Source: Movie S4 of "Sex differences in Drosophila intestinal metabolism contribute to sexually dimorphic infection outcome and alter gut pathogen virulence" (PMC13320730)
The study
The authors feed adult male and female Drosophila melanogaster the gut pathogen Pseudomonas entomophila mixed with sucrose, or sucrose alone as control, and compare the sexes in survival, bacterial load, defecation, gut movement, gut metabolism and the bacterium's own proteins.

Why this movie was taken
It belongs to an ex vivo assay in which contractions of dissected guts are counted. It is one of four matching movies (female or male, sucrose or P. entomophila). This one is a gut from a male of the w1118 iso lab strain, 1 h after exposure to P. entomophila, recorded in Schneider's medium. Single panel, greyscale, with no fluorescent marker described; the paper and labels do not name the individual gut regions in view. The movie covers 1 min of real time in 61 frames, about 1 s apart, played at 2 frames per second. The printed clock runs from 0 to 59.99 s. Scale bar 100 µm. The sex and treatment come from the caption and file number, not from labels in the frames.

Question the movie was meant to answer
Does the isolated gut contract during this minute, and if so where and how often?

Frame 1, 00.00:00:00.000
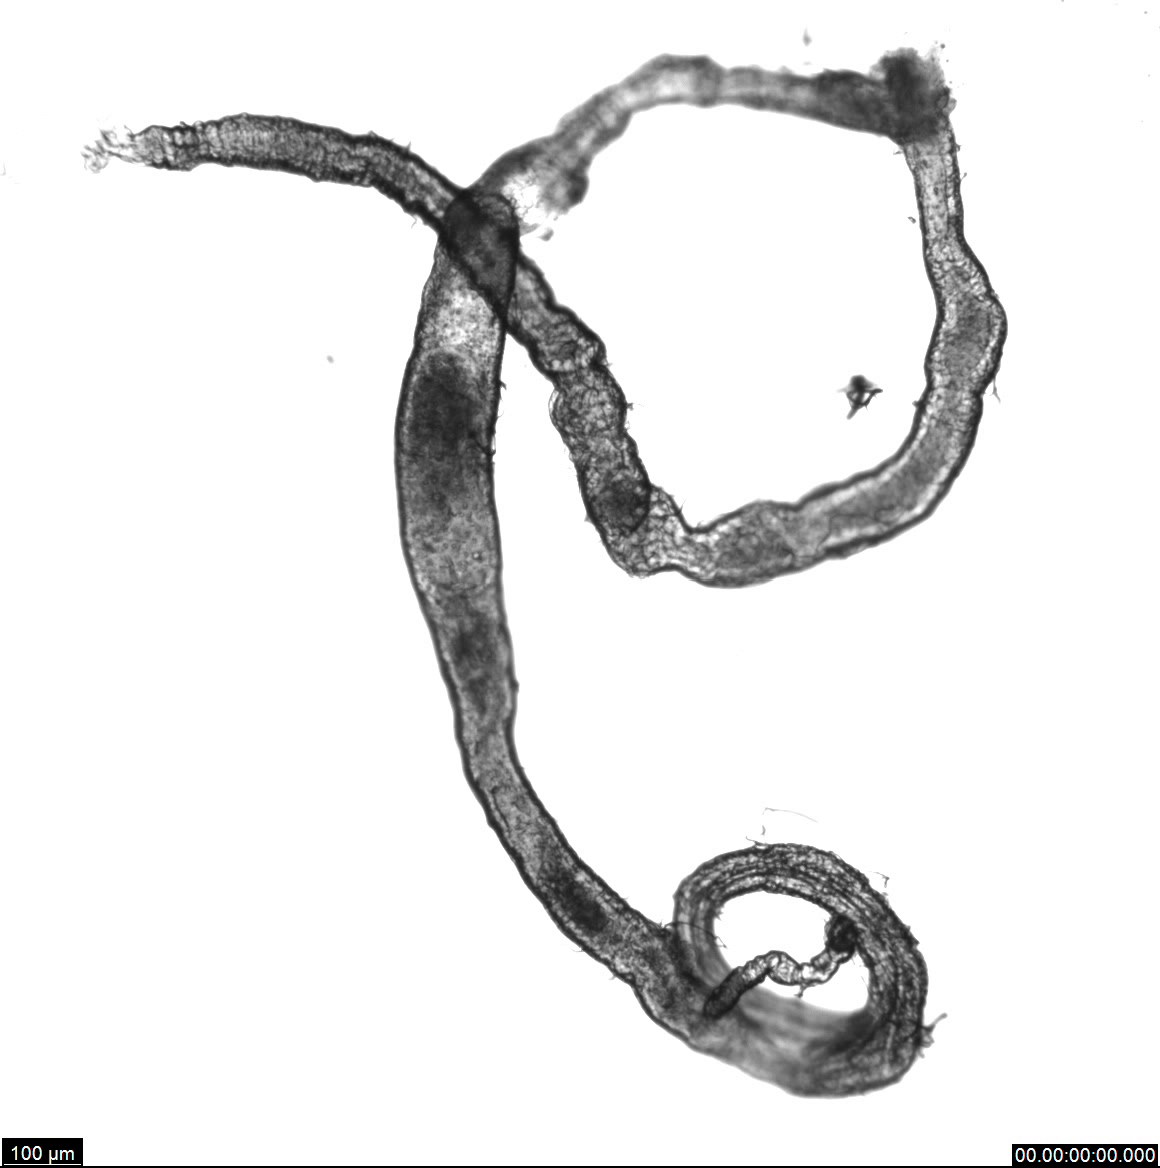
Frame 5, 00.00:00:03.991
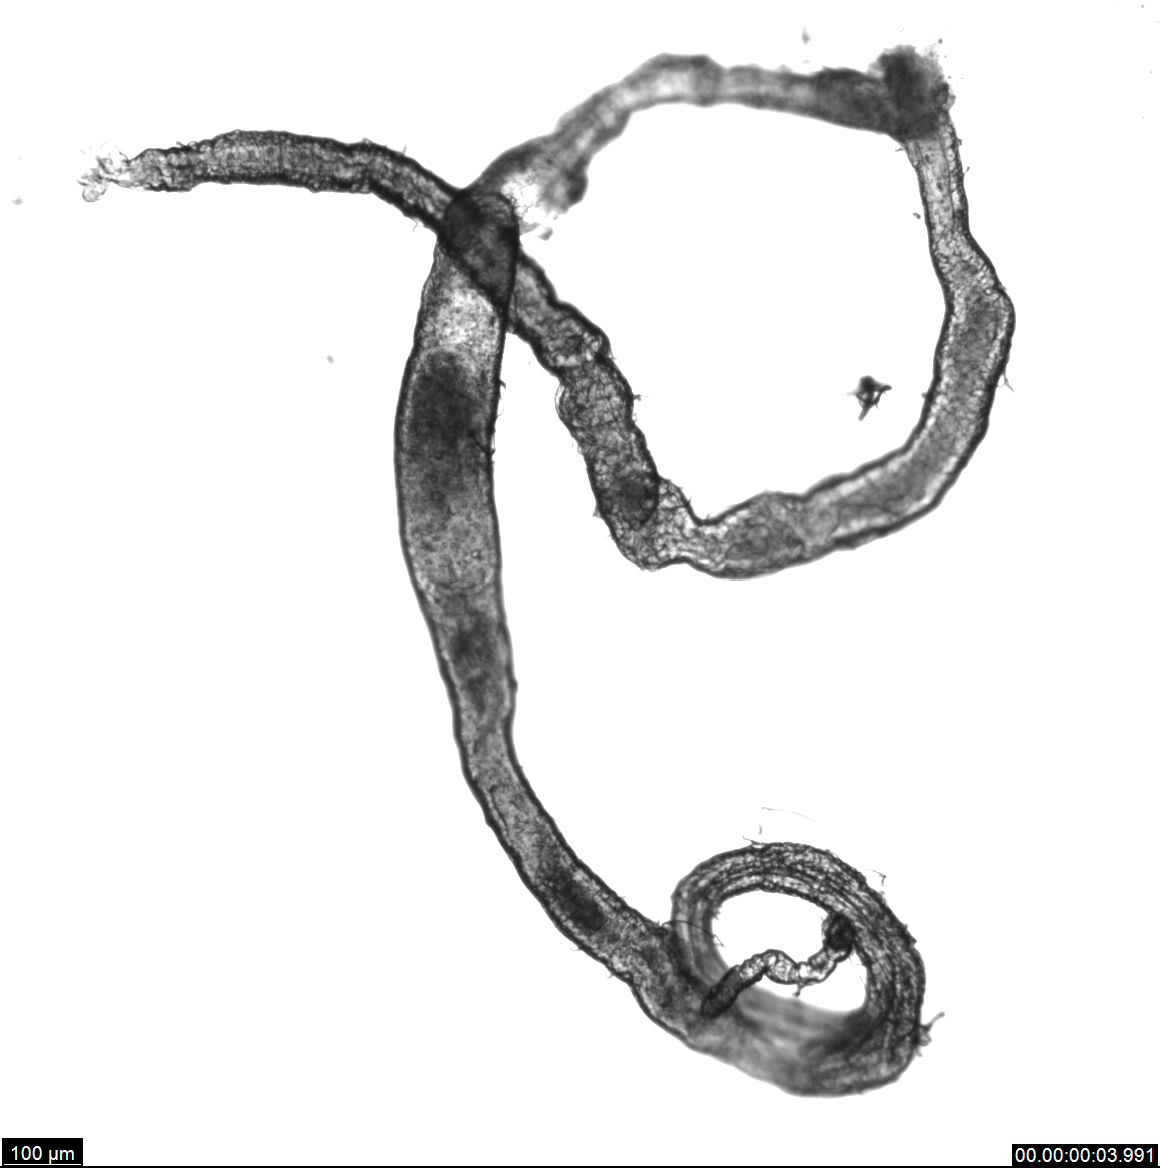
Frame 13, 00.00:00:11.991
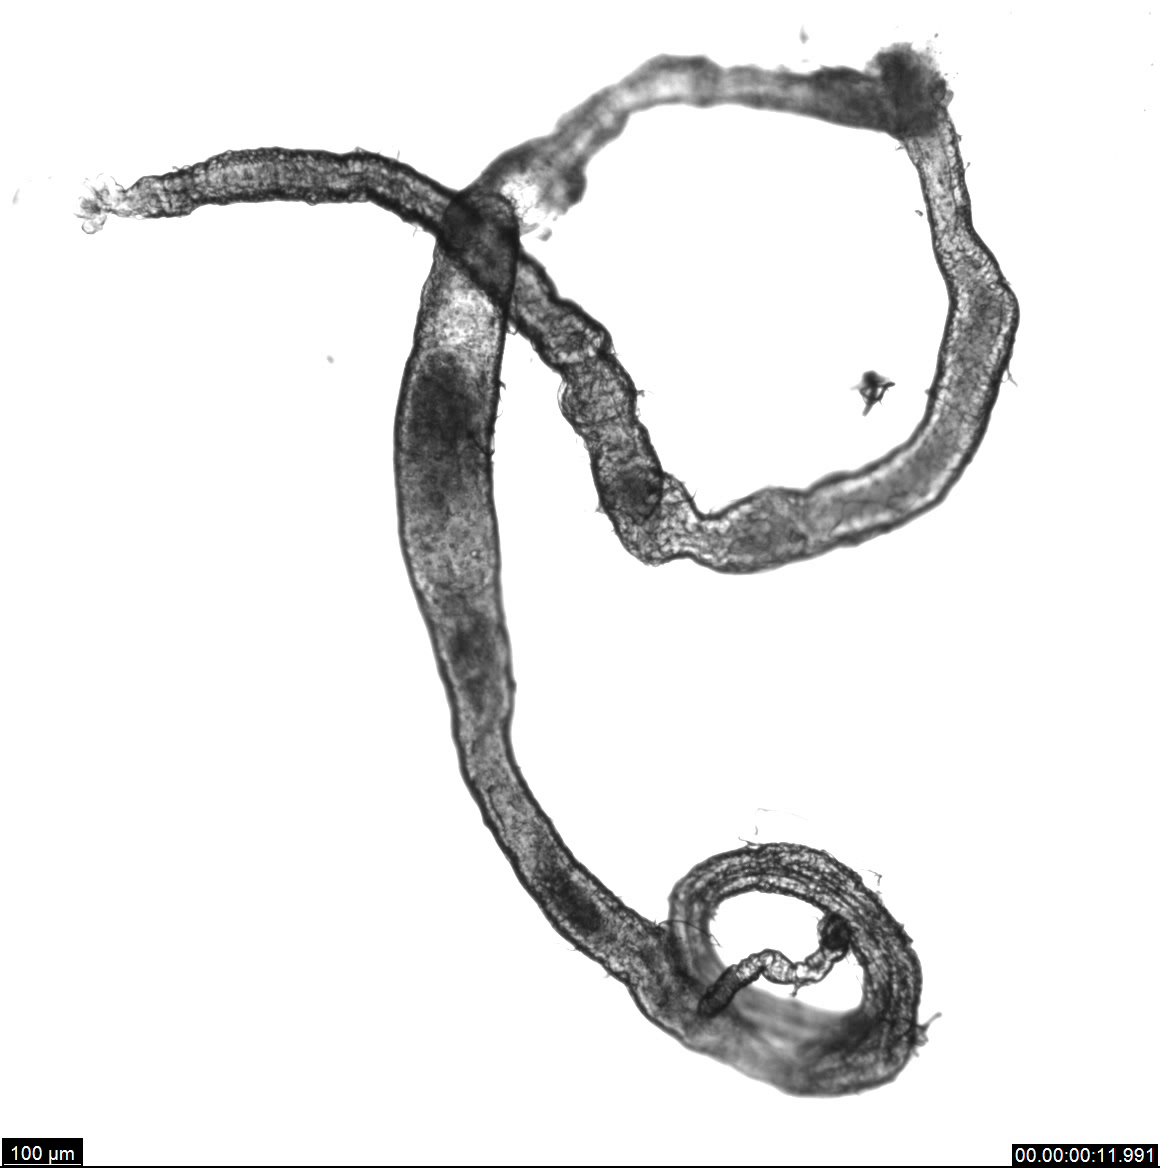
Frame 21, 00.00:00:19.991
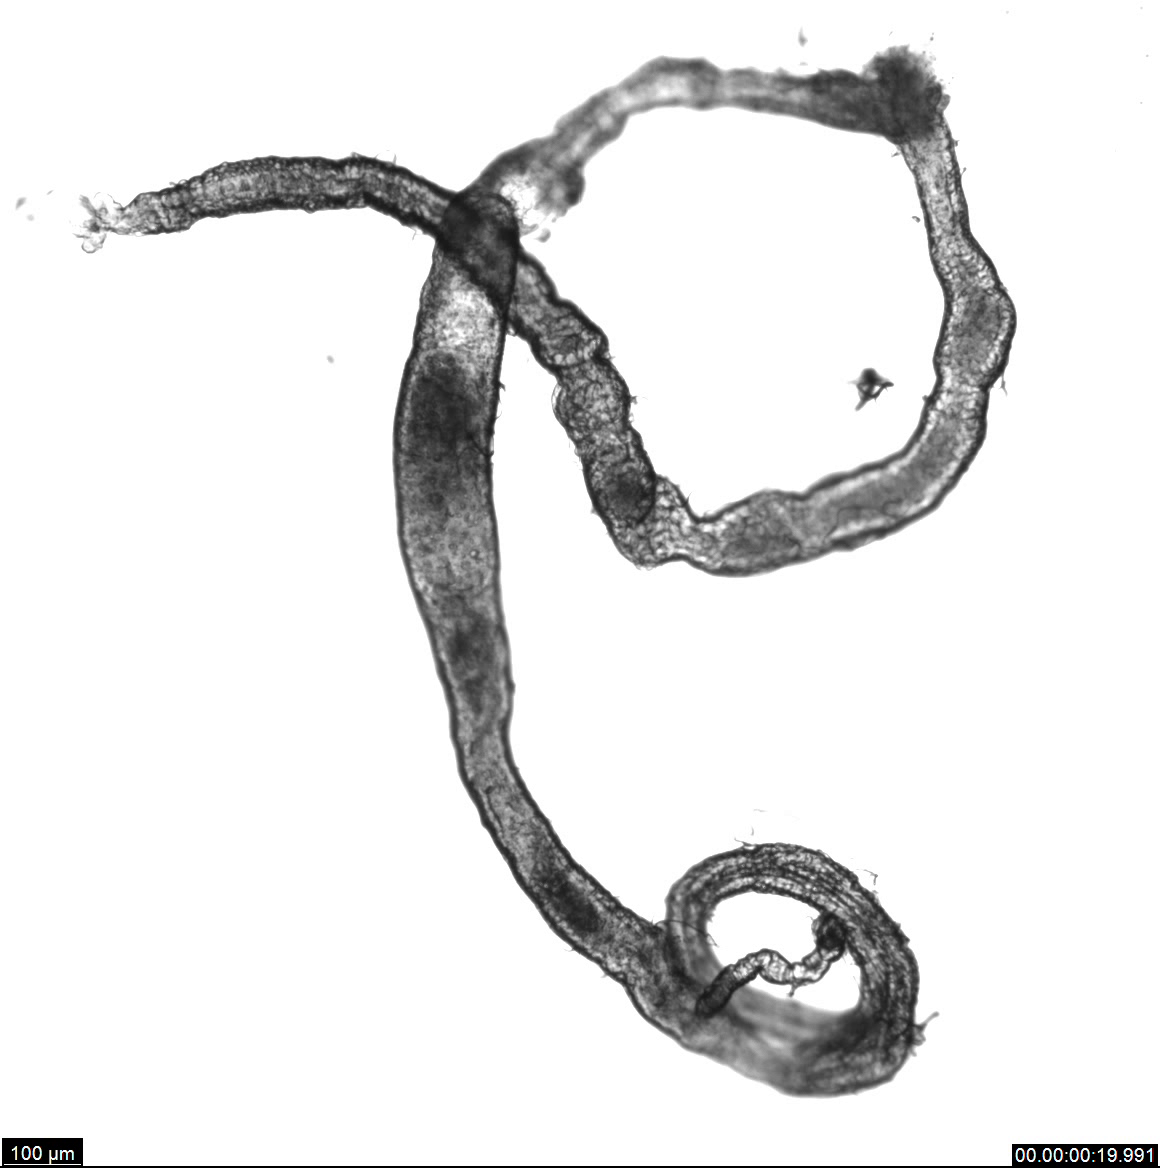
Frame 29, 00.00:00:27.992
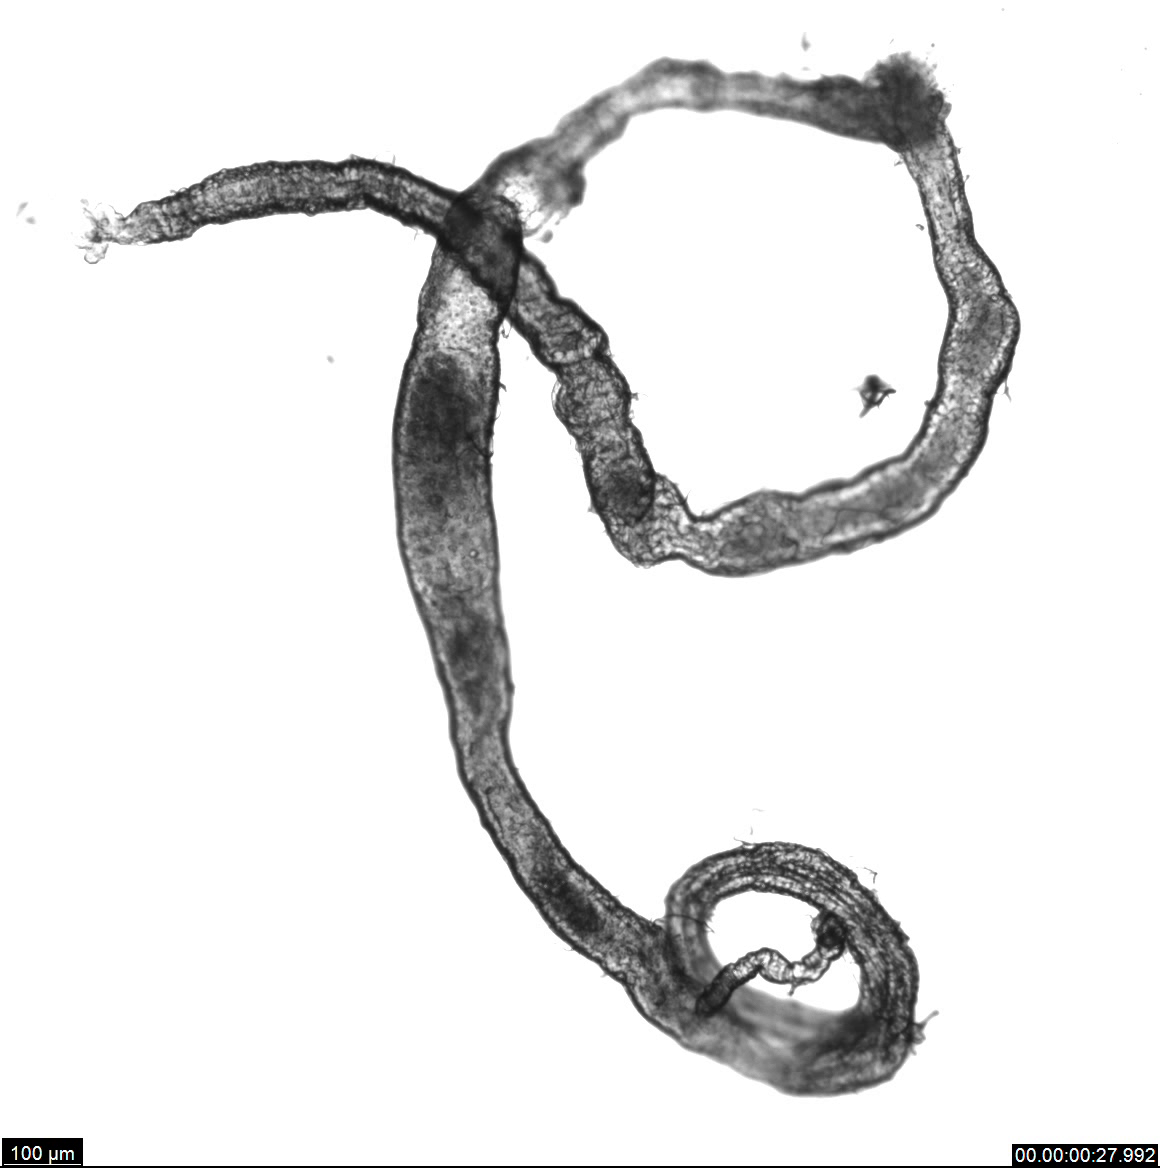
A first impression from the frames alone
The irregular loop squeezes may be two interleaved trains, each about 12 to 16 s apart, starting from opposite sides. The logged loop onsets look irregular in one list, but they split into two trains. The stronger squeezes fall near 6, 20, 32 and 47 s (about 11, 11, 9 and 8% narrowing). The weaker ones fall near 27, 43 and 58 s (about 6, 4 and 7%), and the faint uncounted indentation at 12 s would fit ahead of them. Direction may differ too. The 32 s squeeze began on the bulge side and moved toward the lower bend, and the 47 s one reached that way. The 12 s indentation and the 43 s narrowing lay on the lower-bend side, and the 58 s narrowing shifted toward the bulge. The waist already opening at 0 s would also fit the weaker train. Two neighbouring excitable sites, each with a slow rhythm, could produce this. The grouping was made after seeing only seven or eight events, so chance is a serious alternative.

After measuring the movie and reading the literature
Gut squeezes run both ways along one band
In one male fly's isolated gut, a short band squeezed seven times in a minute, three times moving one way and twice the other (two were too fast to tell), but their timing and depth do not show that two separate rhythms drive them.

Two of three legs of the two-train proposal do not hold, and the deciding tests cannot be run on a one-minute movie with frames 1 s apart.

What is seen: in one isolated male gut, a short band of the outer loop squeezes seven times, near 6, 20, 27, 32, 43, 47 and 58 s. A small lower-side dent appears at 12 s, and the waist is already narrow at 0 s. Narrowing reaches 11 px per frame against 0.3 px noise.

Depth fails. The 'weak' squeezes at 27, 43 and 58 s narrow by 10.6-11.6%, more than the 'strong' ones at 32 and 47 s (7.5-7.7%).

Timing is fragile. The chosen eight events beat shuffled intervals (p=0.018), but not without the 12 s dent (0.077), nor with the 0 or 1 s event (0.13-0.26), nor with first-detectable onsets (0.098). In the proposal's favour, late peak times gave 0 of 500 shuffles as regular. A result that swings this far with small timing choices cannot carry the claim.

Start side holds. Of seven squeezes, three run from the bulge toward the bend (6, 32, 47 s), two run back (43, 58 s), and two finish within one frame. Tube width and, independently, brightness of the gut interior agree in five of five. These match the proposed grouping, which chance would do one time in ten for labels set beforehand; these were set afterwards. The lowest edge threshold blurs the 6 s case, but it also mistracks elsewhere.

The best reading is one band that squeezes irregularly and can be entered from either end. The cause is untested. Two pacemakers remain possible, as does an echo in which a squeeze fills the bulge and prompts a return squeeze 4-5 s later. A neighbouring band 85-150 px away also squeezes; its coupling is not above chance. Recovery time as a reason for depth is only a hint.

In the infected female (S2) one site squeezed twice, both times in the same direction, so two-way squeezing was not repeated. S1 and S3 could not be tracked. Nothing here speaks to sex or infection.

The paper plots only contraction counts, in Figs 3D and 5I; Fig. 4 and the searched supplement add no timing or direction. Its Methods describe 3 min recordings at 200 ms, which could settle direction and triple the intervals.

Two-way spread is known in zebrafish gut and multiple pacemakers in mouse sphincter. What is left as new is small: both directions in one adult fly gut band, one gut.

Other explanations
1. Two slow pacemakers at opposite ends (about 15%). For: 5 of 5 directions; the 12 s lower-side event; intervals 14, 12, 15 and 15, 16, 15 s. Against: depth; grouping made after seeing the data; 2 of 7 squeezes unresolved, one in each train; adding the 0-1 s event to the weak train loosens it (CV 0.04 to 0.12 or 0.16), though that event's true start and direction are unknown.
2. Doublet or echo (about 20%): squeezes at 27 and 43 s are followed 5 and 4 s later by one from the bulge side (32, 47 s), perhaps also 0 then 6 s. For: 43/47 reverses direction, and the bulge widens as the band squeezes (66.8 to 70.6 px at 41-43 s), so stretch could trigger it. Against: 12 to 20 s takes 8 s, 27 s has no direction, and the movie ends before an echo of 58 s. Not separable from rival 1 here.
3. Drive from the second band (under 5%). 4 of 5 of its events come within 3 s after an upper event, but circular-shift p=0.20, and they follow, not lead.
4. Artefact: rejected for the squeezes; two independent measures agree. Frames 1 s apart still limit direction.

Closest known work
Nearest opened: PMC8821699 (opened, passages). Zebrafish larval gut: calcium events start beside a bolus and spread both down (14/22) and up (14/22). Same: two-way spread from a local site. Differs: vertebrate with nerves and bolus; here single squeezes go one way or the other.
PMC10844222 (opened, passages): mouse anal sphincter has several fixed pacemakers, rarely in phase. Same idea as the proposal; differs: mammal, calcium.
PMC2933646 (opened, passages): larval fly midgut junction, about 10.7 contractions/min in w1118. Same: localised repeated squeezes; differs: larva, counts.
PMC6138423 (opened, passages): adult fly gut after bacteria, local longitudinal spasms and no circular thickening; differs: fixed tissue.
PMC9450890 (opened, passages): independently paced calcium in fly gut epithelium, muscle suppressed.
Left as new: one adult fly gut band squeezing in both directions within a minute, n=1 gut. Nine searches, open titles and abstracts only.

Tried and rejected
First kymograph kept hair and nub spikes. Second let the centreline wander after about 13 s and was discarded. Depth measured two ways; neither separates the trains. Recovery-time account of depth: not significant. Coupling to the second band: not above chance. I first read the 0-1 s event as moving the wrong way for the weak train; its shift is only 7 px and its start is unseen, so I no longer count it as evidence on direction. Tracker failure in S1-S3 means absence there is not evidence.

